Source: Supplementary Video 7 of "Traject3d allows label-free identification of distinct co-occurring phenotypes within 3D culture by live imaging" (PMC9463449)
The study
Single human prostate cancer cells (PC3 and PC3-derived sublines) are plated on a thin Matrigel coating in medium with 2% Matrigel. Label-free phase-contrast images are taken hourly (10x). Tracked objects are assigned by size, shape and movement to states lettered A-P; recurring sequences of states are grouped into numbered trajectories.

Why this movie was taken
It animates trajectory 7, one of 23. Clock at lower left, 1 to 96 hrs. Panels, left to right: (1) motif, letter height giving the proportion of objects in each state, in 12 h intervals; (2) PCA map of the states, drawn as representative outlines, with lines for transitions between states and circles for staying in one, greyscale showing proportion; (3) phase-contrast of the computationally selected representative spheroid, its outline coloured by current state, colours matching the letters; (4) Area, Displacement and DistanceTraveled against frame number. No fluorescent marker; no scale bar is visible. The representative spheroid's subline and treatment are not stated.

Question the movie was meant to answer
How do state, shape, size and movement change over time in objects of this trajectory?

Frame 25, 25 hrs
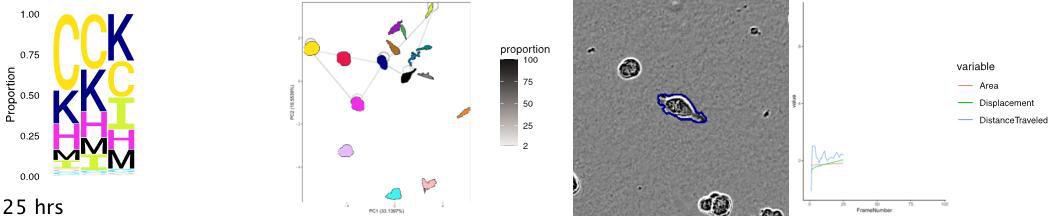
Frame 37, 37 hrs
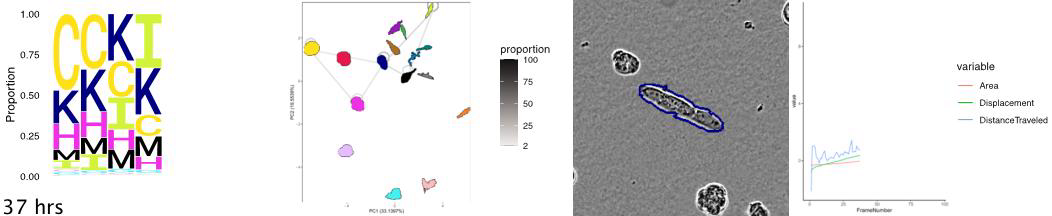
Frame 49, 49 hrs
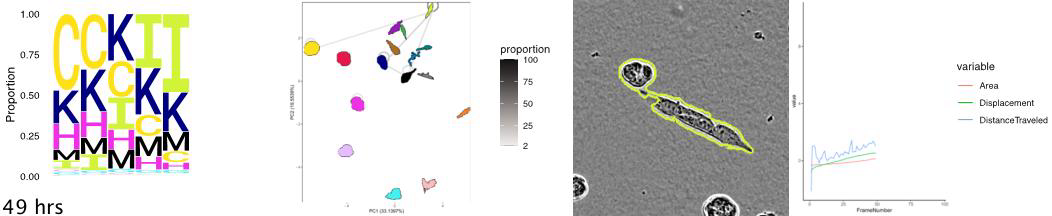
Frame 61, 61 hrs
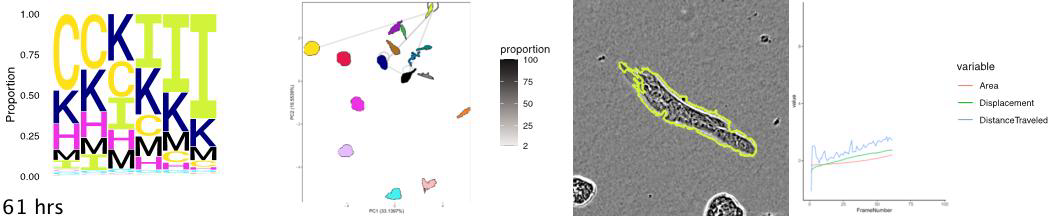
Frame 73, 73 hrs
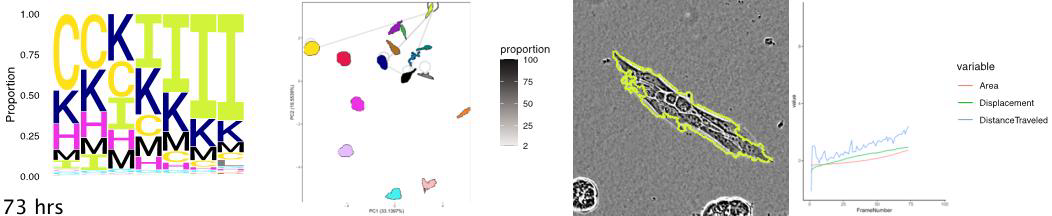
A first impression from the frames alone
A long-stable round spheroid is recruited into an elongated rod and realigns along the rod's axis after contact. Seen: the neighbour stays round and almost stationary for about two days. The rod's tip touches it at 49 hrs, parts at 50 hrs and rejoins at 51 hrs. The bridge then broadens, a thin process appears on the neighbour's far side in line with the rod, and by 61 hrs one aligned body remains. It does not round up or separate again by 96 hrs. Other spheroids in view stay compact. Inference: contact with an already polarised strand may convert a round group to the elongated state through pulling, junction formation or aligned matrix, so strands could grow by recruitment as well as division. It also means that one tracked 'trajectory' can combine two lineages with different state histories. One event cannot separate contact-induced conversion from coincidental elongation.

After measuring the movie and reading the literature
Growing cell strand merges with round neighbour cluster
In one movie an elongating cluster of prostate cancer cells grew until its tip reached a stationary round cluster, and within about ten hours the two had become one aligned strand; whether the touch caused the change cannot be told from this single event.

The test that the causal claim needs, time to elongation in contacted versus matched uncontacted spheroids, cannot be run on these selected, cropped movies, and no cell marker is present. What follows is one event, and its cause is untested.

A prostate cancer cell cluster starts round, elongates by itself between about 19 and 31 h, then grows as a rod. Beyond one tip lies a round neighbour. Registered on static debris, it is almost motionless for two days, never exceeds an aspect ratio of 1.25, and more than doubles in area, so it is a growing cluster. The gap closes from 62 px to about 1 px because the rod lengthens.

The two are linked at 49 h, apart at 50, and linked again from 51. The bridge widens, a thin process appears on the far side at 54-56 h, and the round body is lost between 56 and 58 h. At its old position phase texture falls (SD 67 at 50 h, 37 at 57 h) over a constant background; it climbs again to about 60 late, when strand cells fill the site. By 60-61 h one aligned strand remains. The merger is real and not an outline error.

Cause is open. Timing and shared axis favour an effect of contact. Against it, round clusters elongate or spread without a strand in this movie's own object, in Video 14 where one of two touching round spheroids spreads about 20 h later, and in Video 21's upper spheroid. In this field the bottom spheroid lies beside flattened cells at 74 h yet is compact at 81 h. Video 21 is the only other strand-cluster merger among five movies opened, and its cluster was lobed before contact, so a clean repeat was found in 0 of 5. The round cluster may have changed shape, been overrun, or moved into the rod cell by cell. Pulling, junctions and matrix alignment are not visible. The statement that other spheroids stay compact is too strong.

For reading this representative, outlined area rises by about half in one hour (3455 to 5163 px) with no change of state colour: part of its growth is a second cluster being added. How often this happens in trajectory 7 is unknown. The paper pictures before and after (Fig. 3d, Supplementary Fig. 11A) without comment and discusses merging generally; a reviewer raised aggregation for Videos 14 and 19.

Collision and fusion of organoids in Matrigel is known (PMC6514079), as is leader-assisted invasion. What is left is one well-timed strand-sphere merger: a new case of a known kind.

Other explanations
(a) Coincidental autonomous elongation just after touching, about 0.3: at least three cases of strand-independent elongation or spreading in 6 movies seen (main, 14, 21); against it, the close timing and shared axis. (b) Strand cells overrun the cluster, or its cells leave it one by one for the strand, instead of the cluster changing shape as a unit, about 0.3 (compatible with merger and with a contact effect): a rounded cell lies inside the joint at 57; no marker, so origin cannot be assigned. (c) Fusion only in the outline, or one object passing above or below, about 0.05: the raw round contour and halo are lost. (d) Drift, focus or splicing, about 0.02: debris registration and constant background SD.

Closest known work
Nearest opened: PMC6514079 (passages): chicken gut organoids in Matrigel collide during growth or movement and fuse, with consequences for morphology; ROCK inhibition prevents fusion. Same: collision and fusion in Matrigel time-lapse. Left as new here: a cancer strand and a round cluster ending as one aligned strand, one event. PMC9463449 (source, opened): merging treated as a tracking issue. PMC9343607 (opened, passages): invasive 4T1 cells sort to the edge and lead non-invasive 67NR cells in collagen; mixed spheroids, not a separate sphere. PMC5301232 (opened, passages): states that leader cells promote invasion of non-invasive followers; its cited source PMC3646083 could not be opened. PMC7140612 and PMC11820107: abstract openings only.

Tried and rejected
Panel re-centring as the source of motion: rejected by debris registration. Outline-only fusion: rejected by the raw images. Video 21 as a clean repeat: rejected, its cluster was not stably round before contact, and raw contact at 30-31 rests mainly on the joined outline. Videos 10, 14, 19 and the bottom spheroid as clean negative controls: rejected, none is a strand-sphere contact; Video 19's partner may be dying and Video 10's contact comes only at the end. Contacted-versus-uncontacted timing: not testable with one or two events. Registration failed in frames 83-84. Literature search was limited.

